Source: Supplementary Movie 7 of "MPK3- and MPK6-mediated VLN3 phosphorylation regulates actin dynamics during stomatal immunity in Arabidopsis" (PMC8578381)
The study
Plants can close their stomata when they perceive bacteria or bacterial molecules such as the flagellin peptide flg22. The authors ask what the actin-binding protein villin3 (VLN3) and the kinases MPK3 and MPK6 do in this response, using mutants, biochemistry and live imaging of actin in guard cells.

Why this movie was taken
It is the mock-treated, wild-type control for a companion movie of flg22-treated guard cells; the matching figure describes a 10 min treatment. Actin filaments are labelled with GFP-LifeAct (shown in grey) in guard cells of 10-day-old plants, filmed by variable-angle epifluorescence microscopy. Single panel. The printed clock runs from 0.0 to 133.5 s over 90 frames, about 1.5 s apart (the methods state 1 s intervals). Scale bar 5 µm. Coloured arrowheads (magenta and blue in the frames seen) were added by the authors; their meaning is not stated for the movie.

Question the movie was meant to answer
How do individual actin filaments behave over about two minutes in wild-type guard cells that have not received flg22?

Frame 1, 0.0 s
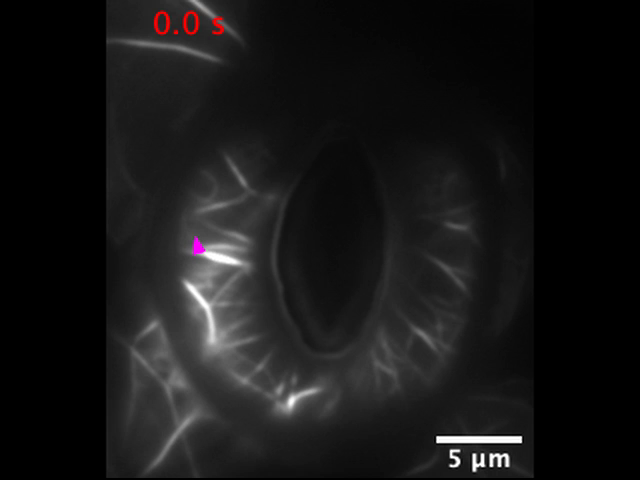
Two guard cells form this stoma, bowed around a central opening. When they take up ions and water, turgor bends them apart and the pore opens; when they lose both, it closes, which restricts gas exchange and can also keep bacteria out. Beneath each plasma membrane lies cortical actin, labelled here by GFP-LifeAct, which binds filaments. In other work, open stomata usually have actin arrayed radially, and closure brings reorganisation into other patterns (PMC8905143) as filaments grow, are severed, and are bundled by proteins such as villins. This mock-treated wild-type pair should show the basal rate of that turnover, against which an flg22 response can be judged.

The stoma looks open: the rim outlines a wide ellipse about 7 µm across, although that faint rim may be the cuticular ledge over the pore rather than the pore itself. In both cells most actin fans out across the cell's width, from the pore side toward the outer wall, as expected of an open stoma. Faint strands are probably single filaments or thin bundles; much brighter ones, including the marked cable and a bent one below it running more along the cell, are probably thick bundles. Neighbouring pavement cells carry longer cables. The dimmer second guard cell may simply lie less well within the shallow illumination. Turnover cannot be judged from one frame.

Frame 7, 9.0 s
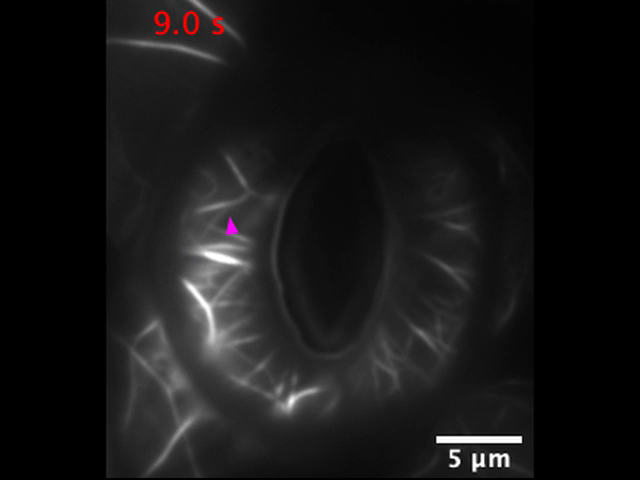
The guard cells keep their thick actin cables in place for these 9 s, while a new fine strand appears in the cortex between them. The brightest cable, the bent one below it and the cluster near the cell's end hold position and shape, consistent with filaments held together by crosslinkers. An oblique fine strand, not visible at 0.0 s, crosses the thin strand above the brightest cable from about 3 s and persists, running up to the curved strand above. A filament that grew in would fit, but so would one settling into the shallow illuminated layer; no advancing tip is resolved. In the second guard cell, one transverse strand becomes clearer while the bright one next to it dims.

The marker advances about 4 µm from the outer wall toward the pore in 4.5 s, roughly 0.9 µm/s, then steps back 1.6 µm by 6.0 s and settles. It therefore probably follows a fine filament rather than the bright cable, as I first assumed, and the step back could mean that filament was shortened or broken. Filaments in guard cells of open stomata grow at about 0.4 µm/s on average (PMC6600335), so this advance would be fast for growth. The pore outline does not change, so this remodelling accompanies no visible stomatal movement.

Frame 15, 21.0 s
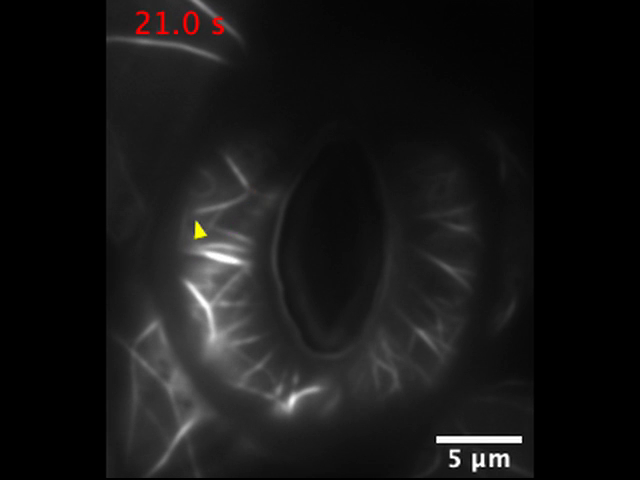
The guard cells' cortical actin mostly holds steady over these 12 s, with changes limited to a few fine strands. The bright cable, the bent one and the cluster near the cell's end keep their place and shape, so these bundles have now outlasted 21 s without visible breakage. The thin strand beside the marker also persists. Nearer the cell's end, the bright node where a transverse strand meets a strand running along the outer wall fades, so that attachment may be loosening. Close to the pore, a broad haze of fine actin resolves by 19.5 s into two spots with a darker gap between them, which local severing or a small shift in depth could each produce.

The first marker stays put until 19.5 s, so nothing flagged there is lengthening. Two differently coded markers appear: one at 16.5–18.0 s beside that pore-side haze, perhaps flagging a break, and one toward the outer wall at 21.0 s. They probably flag other filaments or event types, but I cannot resolve a break or a growing tip at either. The pore outline is unchanged, consistent with a resting, untreated stoma.

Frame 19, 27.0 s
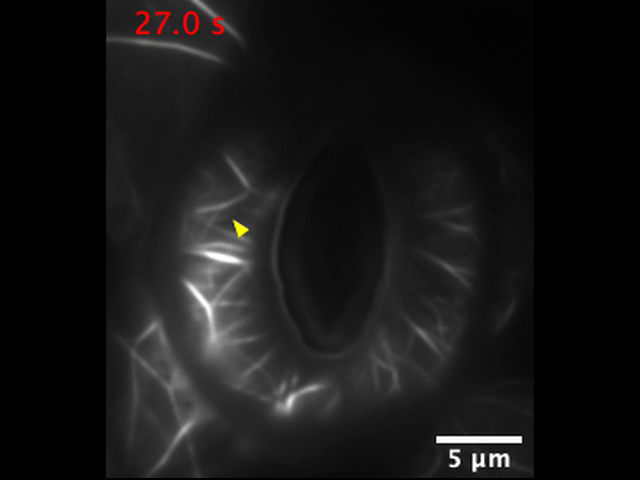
The guard cell lets go of a fine actin link at its end while the thick bundles stay fixed. Until about 24 s a strand runs along the outer wall to the cluster, and a transverse strand bends down to meet it. Between 24 and 27 s the outer-wall strand fades where the two meet, and the transverse strand now ends free. Severing or release of a crosslink would explain the parting; the outer-wall strand dipping out of the illuminated layer is also possible, and no break is caught in a single frame.

The marker that appeared near the outer wall moves about 1.7 µm toward the pore, at roughly 0.55 µm/s, until 24 s. It is absent at 25.5 s, then returns slightly farther on with a new orientation. That pace is close to the 0.4 µm/s average for filament growth in guard cells of open stomata (PMC6600335), so it may track an elongating end, but I cannot resolve that end. In the one unmarked frame, the thin strand and the oblique strand crossing it are both intact. The bundles, the second guard cell's array and the pore rim hold, so basal turnover here seems confined to fine actin, without detectable pore movement.

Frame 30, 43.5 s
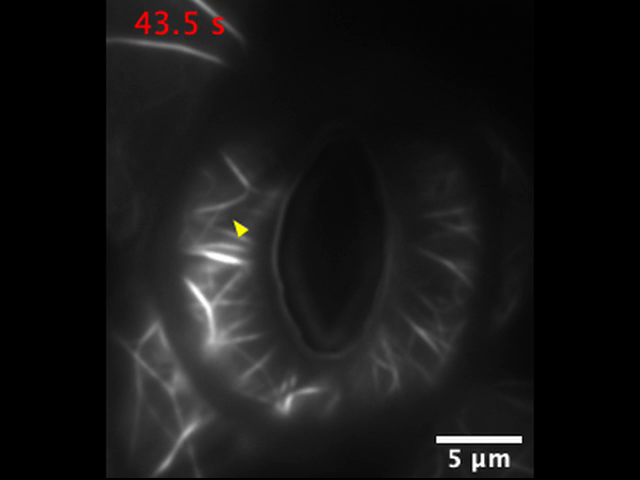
The guard cell finishes detaching fine actin at its end, and the pieces relax, while its thick bundles stay fixed. The outer-wall strand toward the cluster fades further and does not return to the transverse strand it had joined. That transverse strand, bent until about 24 s, now lies straight. Straightening suggests it had been held under tension and was released, which favours a true detachment over a simple change in depth. At the same time the link between the cluster's arm and its bright knot, thick at 27 s, narrows to a thin neck, so the whole cell-end region seems to be rearranging.

The brightest cable and the bent one have lasted over 40 s, consistent with crosslinked, stabilised actin, though LifeAct cannot show whether subunits exchange within them. The marker stays still beside a faint strand, so nothing there is visibly lengthening. In the second guard cell, a faint link running along the cell begins to show between two transverse strands. In an adjacent pavement cell, cables drift a fraction of a micrometre, perhaps pulled by myosin-driven motion. The pore rim holds, so the stoma shows no detectable closure.

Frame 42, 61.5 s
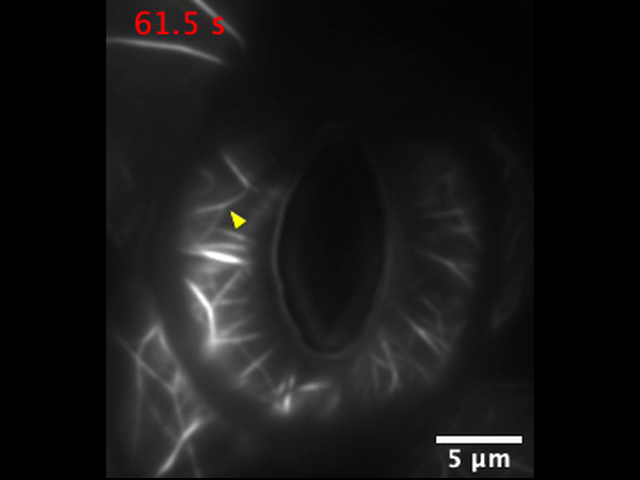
The guard cells remodel two links between actin strands while most of their bundles stay put. At the first cell's end, the thin neck joining the cluster's arm to the bright knot fades, and by 61.5 s a dark gap separates them. The arm's far tip meanwhile sits slightly farther from the knot, which favours sliding or release of a crosslink over loss at its tip. Severing at the junction, or the link dipping out of the illuminated layer, could also open this gap; no sudden break is seen. In the second guard cell the opposite happens: the faint link running along the cell strengthens until it clearly joins two transverse strands near the outer wall. A filament growing or swinging into side-on contact would fit, but no tip is resolved.

The marker stays still until 60.0 s, then shifts about 0.6 µm toward the curved strand above. The oblique strand beside it already spanned to that strand, and stays attached, so the shift coincides with no new contact that I can see. The brightest and bent cables have lasted a minute, and the pore rim is unchanged.

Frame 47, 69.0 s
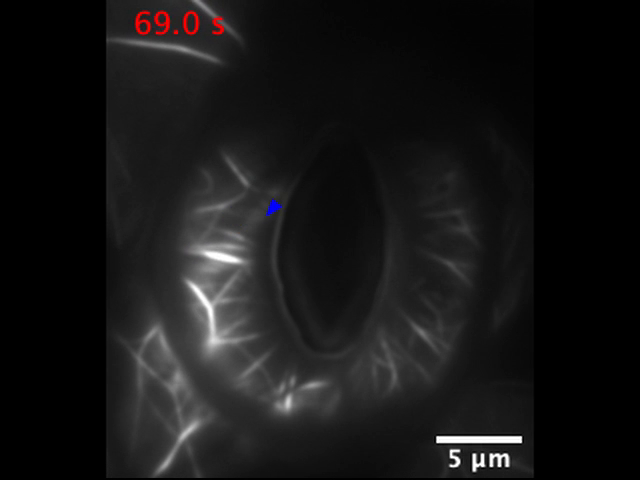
The guard cell may be extending a fine filament across its pore-side cortex. The older marker holds beside the oblique strand that reaches the curved strand, then disappears after 66 s. A second marker appears above that junction at 63 s, creeps down to it by 66 s, then travels about 2 µm toward the pore in 3 s, roughly 0.7 µm/s. That pace is plausible for filament growth, though faster than the 0.4 µm/s average in guard cells of open stomata (PMC6600335). The faint haze along its path, some of it present earlier, brightens slightly as the marker passes, but I cannot resolve an advancing tip; a filament sliding or entering the illuminated layer would look similar. The oblique and curved strands both persist, without visible severing.

At the cell's end, the gap between the cluster's arm and the bright knot seems to narrow again, which favours flexing or a depth change over permanent severing or crosslink release. The brightest and bent bundles and the pore rim remain fixed.

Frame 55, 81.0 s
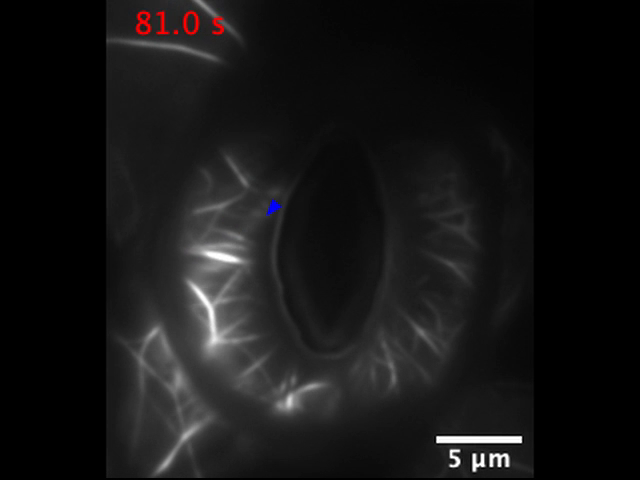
The guard cell rejoins an actin link that had opened earlier, while the rest of its array stays almost unchanged. At the cell's end, the cluster's arm draws closer to the bright knot over several seconds, and by 81.0 s the two form one continuous curved strand. Such gradual rejoining of the same two pieces favours a flexible bundle swinging or dipping within the shallow illumination, which weakens the severing I considered at 61.5 s. Reattachment by a crosslinker or end-to-end annealing would look similar, and neither can be resolved here.

The marker stays still beside the same faint haze, with no filament lengthening beyond it, so the extension I suggested at 69.0 s gains no support. In the second guard cell, a transverse strand near mid-cell seems clearer toward the outer wall. Near that cell's end, one limb of a forked set of strands brightens and becomes beaded while the cross-strand joining it to its neighbour dims. Filaments gathering into one bundle would fit, as would a shift of that limb toward the illuminated surface. The brightest and bent bundles have now lasted 81 s, and the pore rim is unchanged.

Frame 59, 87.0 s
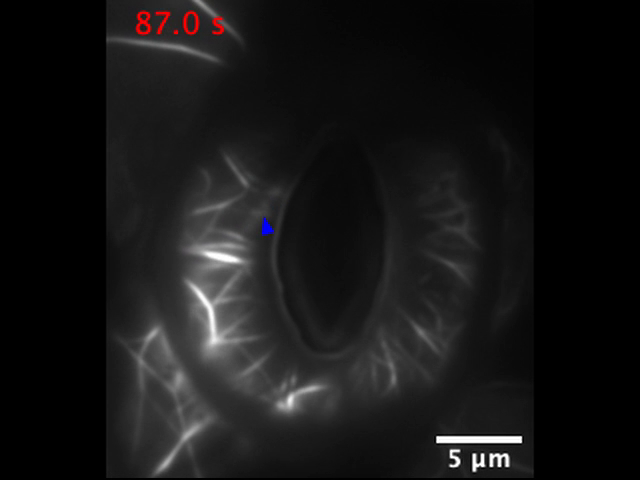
The guard cell seems to lengthen one fine actin strand while the thicker array holds. From the lower end of the bent cable, the strand running across the cell toward the pore reaches about half a micrometre farther by 84 s and then stays there. The oblique branch sharing its base dims slightly. Brief filament elongation along an existing strand would fit, but the advance averages only about 0.2 µm/s, below the 0.4 µm/s mean for guard cells of open stomata (PMC6600335), and it does not continue. Sliding, or the far end tilting into the illuminated layer, could look the same.

The marker holds until 85.5 s, then turns at 87.0 s with its tip almost unmoved, so it probably flags a new event on the same structure. The faint actin there looks slightly clearer and patchier, with no resolvable break or growing end.

The rejoined arm and knot stay continuous, so that contact is not momentary. The brightest and bent bundles and the pore rim remain fixed.

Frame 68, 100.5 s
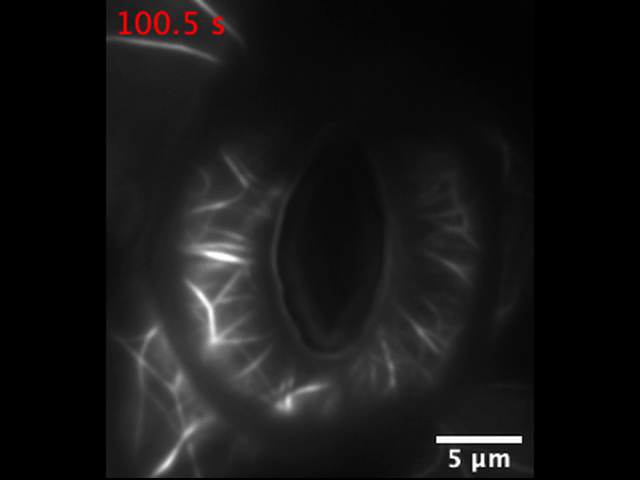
The guard cells shift fine actin sideways while their thick bundles stay in place. In the first cell the oblique strand, nearly stationary until about 88 s, begins to sweep away from the pore, moving roughly 0.3–0.4 µm toward the outer wall by 100.5 s while still crossing the thin strand. Such smooth displacement of an intact strand suggests sliding or swinging, perhaps from myosin or cytoplasmic movement, rather than assembly and loss. A faint second line also becomes clear beside the strand above the curved one, so two filaments lie close in parallel there; a bundle splaying or a neighbour entering view would look alike.

In the second guard cell, the strand running along the cell now extends past the upper of the transverse strands it links, forming a nearly continuous line near the outer side. No advancing tip is resolvable. Near that cell's end, the beaded limb brightens further.

In the first guard cell, the strand lengthened from the bent cable grows no further. The cluster's arm stays joined to its knot and looks slightly straighter. The marker holds until 99.0 s and is gone by 100.5 s, yet the faint, patchy actin beside it remains, so its removal need not mean a filament was lost. The thick bundles have now lasted over 100 s, and the unchanged pore rim gives no sign of closure.

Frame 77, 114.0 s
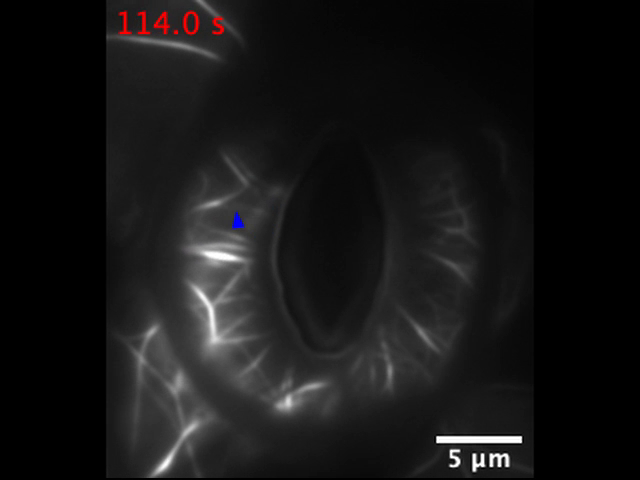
The guard cell carries a patch of fine actin away from the pore while its thick bundles stay put. The oblique strand keeps sweeping toward the outer wall, about 0.6 µm in these 13.5 s at roughly 0.05 µm/s, and fades but does not break. Over the same seconds the curved strand becomes straighter, its brightest part shifts outward and gains about 15% in brightness, and its connection to the strand above weakens. Strands moving together suggest sliding or pulling, perhaps by myosin, more than independent turnover, although rotation into the illuminated layer could add to it.

The marker returns beside the patchy pore-side actin at 102.0 s, holds until 108.0 s, then steps about 1.3 µm away from the pore by 109.5 s and stays there, as that patch begins to dim. That reversal would fit a filament shortening, perhaps by severing and depolymerisation, but I can resolve neither a break nor a retreating end, and sliding would move an end the same way.

In the second guard cell, the two beads on the end limb fuse into one bright segment and the cross-strand beside it is lost; the bright oblique bundle next to it lengthens toward the pore. The brightest and bent bundles have now outlasted 114 s, and the pore rim is unchanged.

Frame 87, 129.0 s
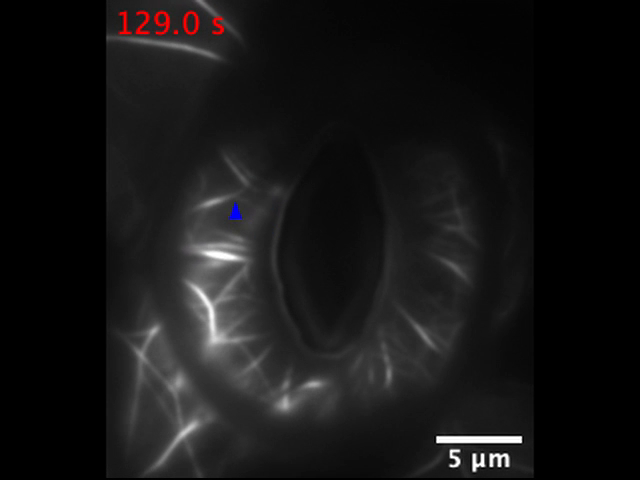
The guard cell seems to keep thinning its fine actin near the pore while its bundles flex. The pore-side end of the curved strand stays only weakly linked to the strand above, and the patchy actin beside it fades into haze. Around 124–128 s a short thin arc shows on the pore side of the curved strand. The marker holds until 127.5 s, then shifts about 0.6 µm to point at this stretch by 129.0 s, so it may flag severing or shortening there. I can resolve neither, and movement out of the illuminated layer or some bleaching could contribute. The oblique strand has stopped sweeping and rests near the outer wall.

At the cell's end, the link between the cluster's arm and the knot thins again. Opening, rejoining and thinning at the same junction favour repeated bending or dipping over lasting severing. Two short strands beside the knot, which had been drawing together, now appear as one, which would fit side-on bundling. The outer-wall strand lost near 27 s has not re-formed, so that detachment has lasted more than 100 s.

The bent cable's outer end bows slightly outward, yet both thick bundles have lasted 129 s. The pore rim stays open, so basal remodelling continues without visible closure.

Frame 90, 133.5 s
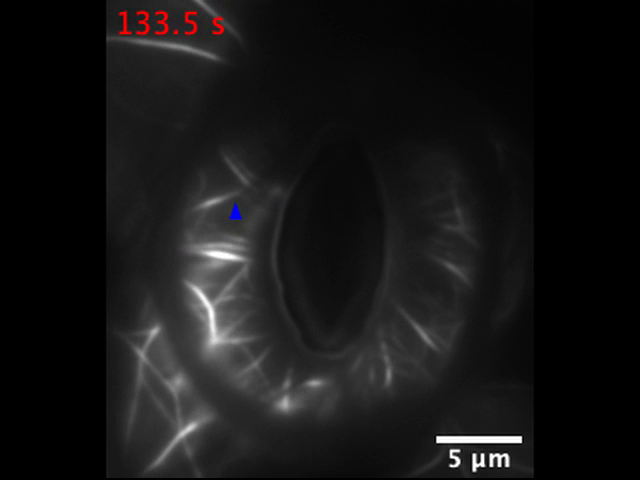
The guard cells finish the movie with fine links still changing between stable thick bundles. Beside the stationary marker, a short dark gap now separates the pore-side end of the curved strand from the strand above. Local severing or shortening there would fit, but the strand's earlier outward shift means sliding could also have opened the gap, and a dip out of the illuminated layer could look the same. At the cell's end, the thinned link between the cluster's arm and the knot fades until the arm stands apart again. This second opening at the same junction fits repeated flexing better than lasting severing.

The brightest and bent bundles have lasted the full 133.5 s, although the brightest has dimmed by about 15% since the start, more than the bent one, so it may have lost some filaments. Both cells keep their largely transverse array around an unchanged pore rim. Without flg22, this pair thus shows slow, local rearrangement of fine actin and no visible closure; one stoma cannot set the wild-type rate, nor show what villin or the MAP kinases contribute.

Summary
Guard cells open or close the pore by changing turgor, while cortical actin beneath the plasma membrane is continually built, lost and rearranged. In this untreated pair, thick bundles in the better-illuminated cell persist from 0 to 133.5 s, probably held by crosslinkers, and the array stays largely transverse around an unchanged pore rim, as expected of an open stoma. Finer actin changes slowly and locally. An oblique strand appears within the first 6 s and lasts. At the cell's end, a strand along the outer wall detaches at 24–28 s and never re-forms, and the transverse strand it had joined straightens. A bundle arm nearby separates from its bright knot by 61.5 s, rejoins by 81 s and stands apart again by 133.5 s. From about 88 to 114 s the oblique strand sweeps about 1 µm away from the pore while the curved strand straightens and brightens outward; by 133.5 s the curved strand is separated from the strand above. In the second guard cell, a lengthwise link forms between transverse strands from about 36 s and extends by 100.5 s, and strands near its end merge into one bright segment by about 109 s. No stomatal closure is visible.

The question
The movie answers the question partly. It clearly shows the general behaviour: thick bundles persist, fine strands appear, detach, slide or join over seconds to tens of seconds, and the array keeps its layout (compare 0.0, 69.0 and 133.5 s). It does not clearly show how single filaments grow, break or shorten. In the flg22 companion movie, markers of the same style follow a visible strand whose end retreats, so the markers here probably follow filament ends. They advance at about 0.9 µm/s at 0–4.5 s, 0.55 µm/s at 21–24 s and 0.7 µm/s at 66–69 s, and step back at 6.0 and 109.5 s. Published growth in guard cells of open stomata averages about 0.4 µm/s (PMC6600335), but I could resolve no tip here, so these are not measured growth rates. The best candidate for a lasting detachment is the outer-wall strand at 24–28 s; the curved strand at 129.0–133.5 s is less certain. One stoma cannot define the wild-type rate.

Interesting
First, the transverse strand straightens once it parts from the outer-wall strand (21.0, 27.0, 43.5 s). It may have been held under tension and released by severing or crosslink loss, unlike the nearby arm and knot, which part and rejoin and so probably flex. I am moderately confident. Fast z-stacks in wild type and *vln3* would test it.

Second, the oblique strand moves smoothly outward at about 0.05 µm/s (87.0, 100.5, 114.0 s), with the curved strand's bright part shifting the same way. This could be myosin-driven sliding or streaming, which would mimic filament loss near the pore. I am fairly sure of the movement, not its cause. Filming in myosin mutants would help.

Third, the second guard cell gains a lengthwise line across its transverse array (43.5, 61.5, 100.5 s), still present at 133.5 s. In guard cells of open stomata, longitudinal filaments are usually severed more often than radial ones (PMC6600335), so its persistence is notable. It might be a basal link, or an early step in reorganisation. I am fairly sure it becomes clearer, but not that it assembled. Longer filming with simultaneous pore measurement, in many mock- and flg22-treated stomata, would distinguish these.

